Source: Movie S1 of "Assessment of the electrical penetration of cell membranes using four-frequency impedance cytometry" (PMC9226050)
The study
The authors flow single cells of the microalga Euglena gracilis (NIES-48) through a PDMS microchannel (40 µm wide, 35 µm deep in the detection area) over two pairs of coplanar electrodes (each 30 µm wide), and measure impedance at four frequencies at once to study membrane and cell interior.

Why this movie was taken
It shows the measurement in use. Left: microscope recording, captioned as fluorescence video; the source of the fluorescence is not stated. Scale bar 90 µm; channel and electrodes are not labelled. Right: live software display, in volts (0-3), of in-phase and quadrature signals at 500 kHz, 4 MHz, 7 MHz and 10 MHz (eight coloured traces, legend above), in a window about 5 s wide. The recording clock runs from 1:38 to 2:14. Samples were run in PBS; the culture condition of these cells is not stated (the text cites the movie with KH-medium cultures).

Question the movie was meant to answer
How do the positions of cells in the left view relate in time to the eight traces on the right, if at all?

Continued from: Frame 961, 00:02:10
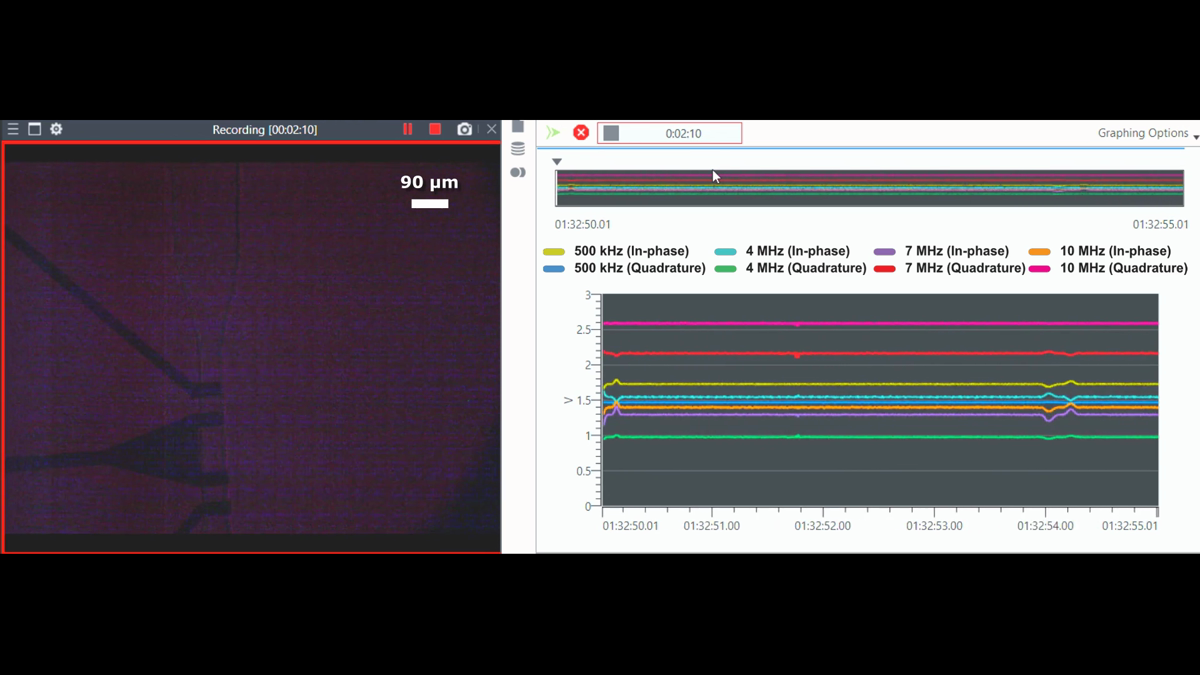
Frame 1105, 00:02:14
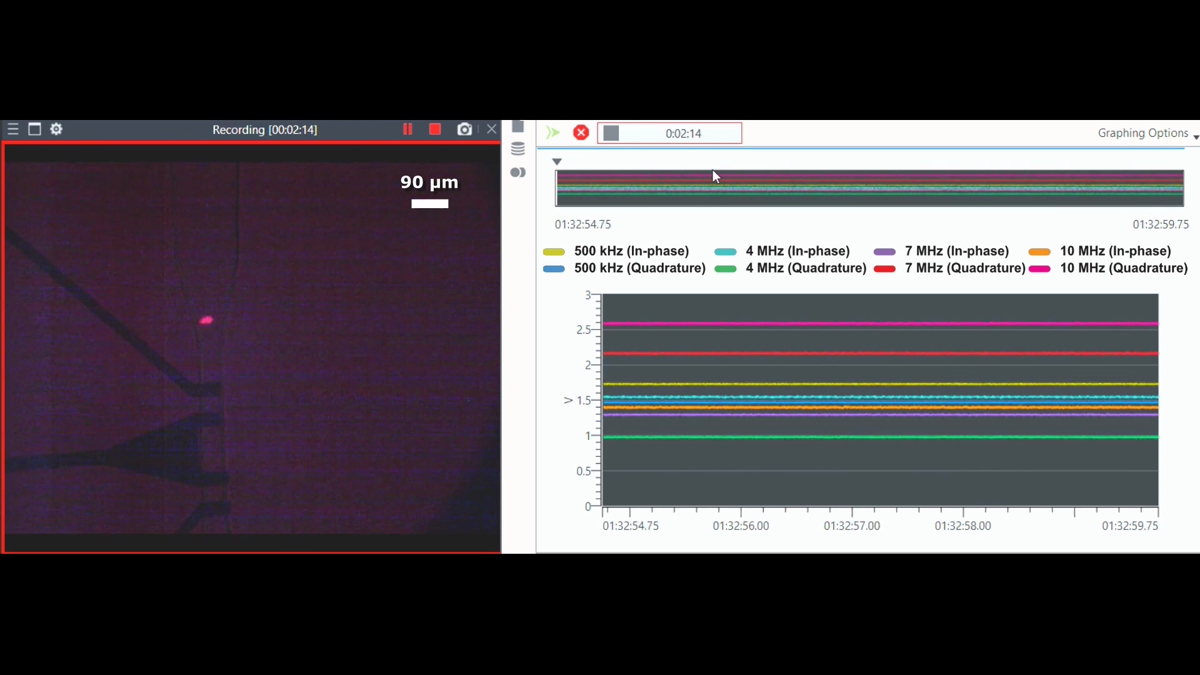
A single Euglena is approaching the electrodes but has not reached them. It is in view for about 2 s, starting some 30 µm from one side wall, and ends in the taper roughly 160 µm upstream of the first electrode. All traces stay flat behind the departing 54 s event, again tying the signal to position over the electrodes.

The cell does not simply follow the stream. In the still-straight channel it advances at only about 0.05–0.13 mm/s, where earlier cells made about 0.2–0.8 mm/s, and shifts about 55 µm sideways to the midline within 0.9 s. Beside the wall it turns slowly, in the direction expected from shear there. Near the midline, where sideways shear should be weak, it reverses and turns about 300° in a second. Flagellar swimming and steering would explain this best, but it is a guess: abrupt transfer to PBS nearly immobilises this strain (PMC13413957), so the cell would have to be tolerant or only recently transferred. Drag or shear near the floor or roof could also slow and turn it.

It then speeds up to about 0.5 mm/s and slows again while swinging across the flow in the taper. Its shorter outline there could be tilt or pellicle-driven shape change. Either would affect its signal, but its crossing is not shown.

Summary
Flow carries single Euglena through a narrowing channel and over two electrode pairs. A cell there displaces conductive saline and disturbs the current. In general, low frequencies report mainly cell size, while higher ones increasingly reach membrane and then cytoplasm and organelles (PMC8615761).

From 1:38 until about 1:42 no cell was visible and the traces were flat. At 1:43 one long cell crossed. Between about 1:46 and 1:52 seven more followed, five singly and then two close together, whose four lobes stayed separable. One cell crossed at about 1:57. None crossed for the next 8 s. A dim, compact cell crossed at about 2:05 and a tumbling, slower one at about 2:09. At 2:14 a last cell was still upstream, with flat traces. Arrivals were irregular, and baselines recovered after each transit.

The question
Answered for position and timing. All eleven cells seen crossing gave a two-lobed signal, and every clear two-lobed signal had a visible cell. The first lobe marks the first pair and the opposite lobe the second; lobe order never changed. Lobes appear on the plot on average about 0.05 s after the cell passes each pair, and at most about 0.13 s, comparable to the roughly 0.1 s refresh of camera and plot. The electrode fingers partly hide the cells, which adds to this uncertainty. Cells in the wider channel or taper left the traces flat. The lobes coincide across responding traces but differ in size and sign: 7 MHz in-phase moved most, 10 MHz quadrature barely, and 500 kHz quadrature not visibly. Ragged events at 38.6, 48.3–48.7 and 51.8 s, mainly in 7 MHz quadrature, came with no cell in view and are probably interference. What the lobe sizes say about membrane or interior cannot be read without calibration.

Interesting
First, cells travel at different speeds. Approach speeds ranged from about 0.2 to 0.8 mm/s and crossing speeds from about 1.1 to 3 mm/s, and cells that approached faster tended to cross faster (rank correlation about 0.6, eleven cells). Each cell may keep its height in the flow, though flow changes could contribute. Confidence is moderate; passive beads tracked in depth would test this.

Second, the last cell lagged, crossed from near the wall to the midline and then turned about 300° there in a second. This could be flagellar swimming, although abrupt transfer to PBS nearly immobilises this strain (PMC13413957), or drag and shear near the floor or roof. Another cell, at 1:43, also turned near the midline, so turning alone does not prove steering. Confidence is low; compare deflagellated cells using high-speed imaging.

Third, lobe size varied more than twofold at 7 MHz in-phase without following outline length or brightness: the dim, compact cell gave larger lobes than the bright, longer one after it. Height above coplanar electrodes is known to spread signals even from identical beads (PMC8533872); volume, tilt and internal composition such as paramylon could add to it. Confidence that they differ is high, but low for any cause. Pairing height-corrected, calibrated frequency ratios with images and paramylon measurements could separate these.

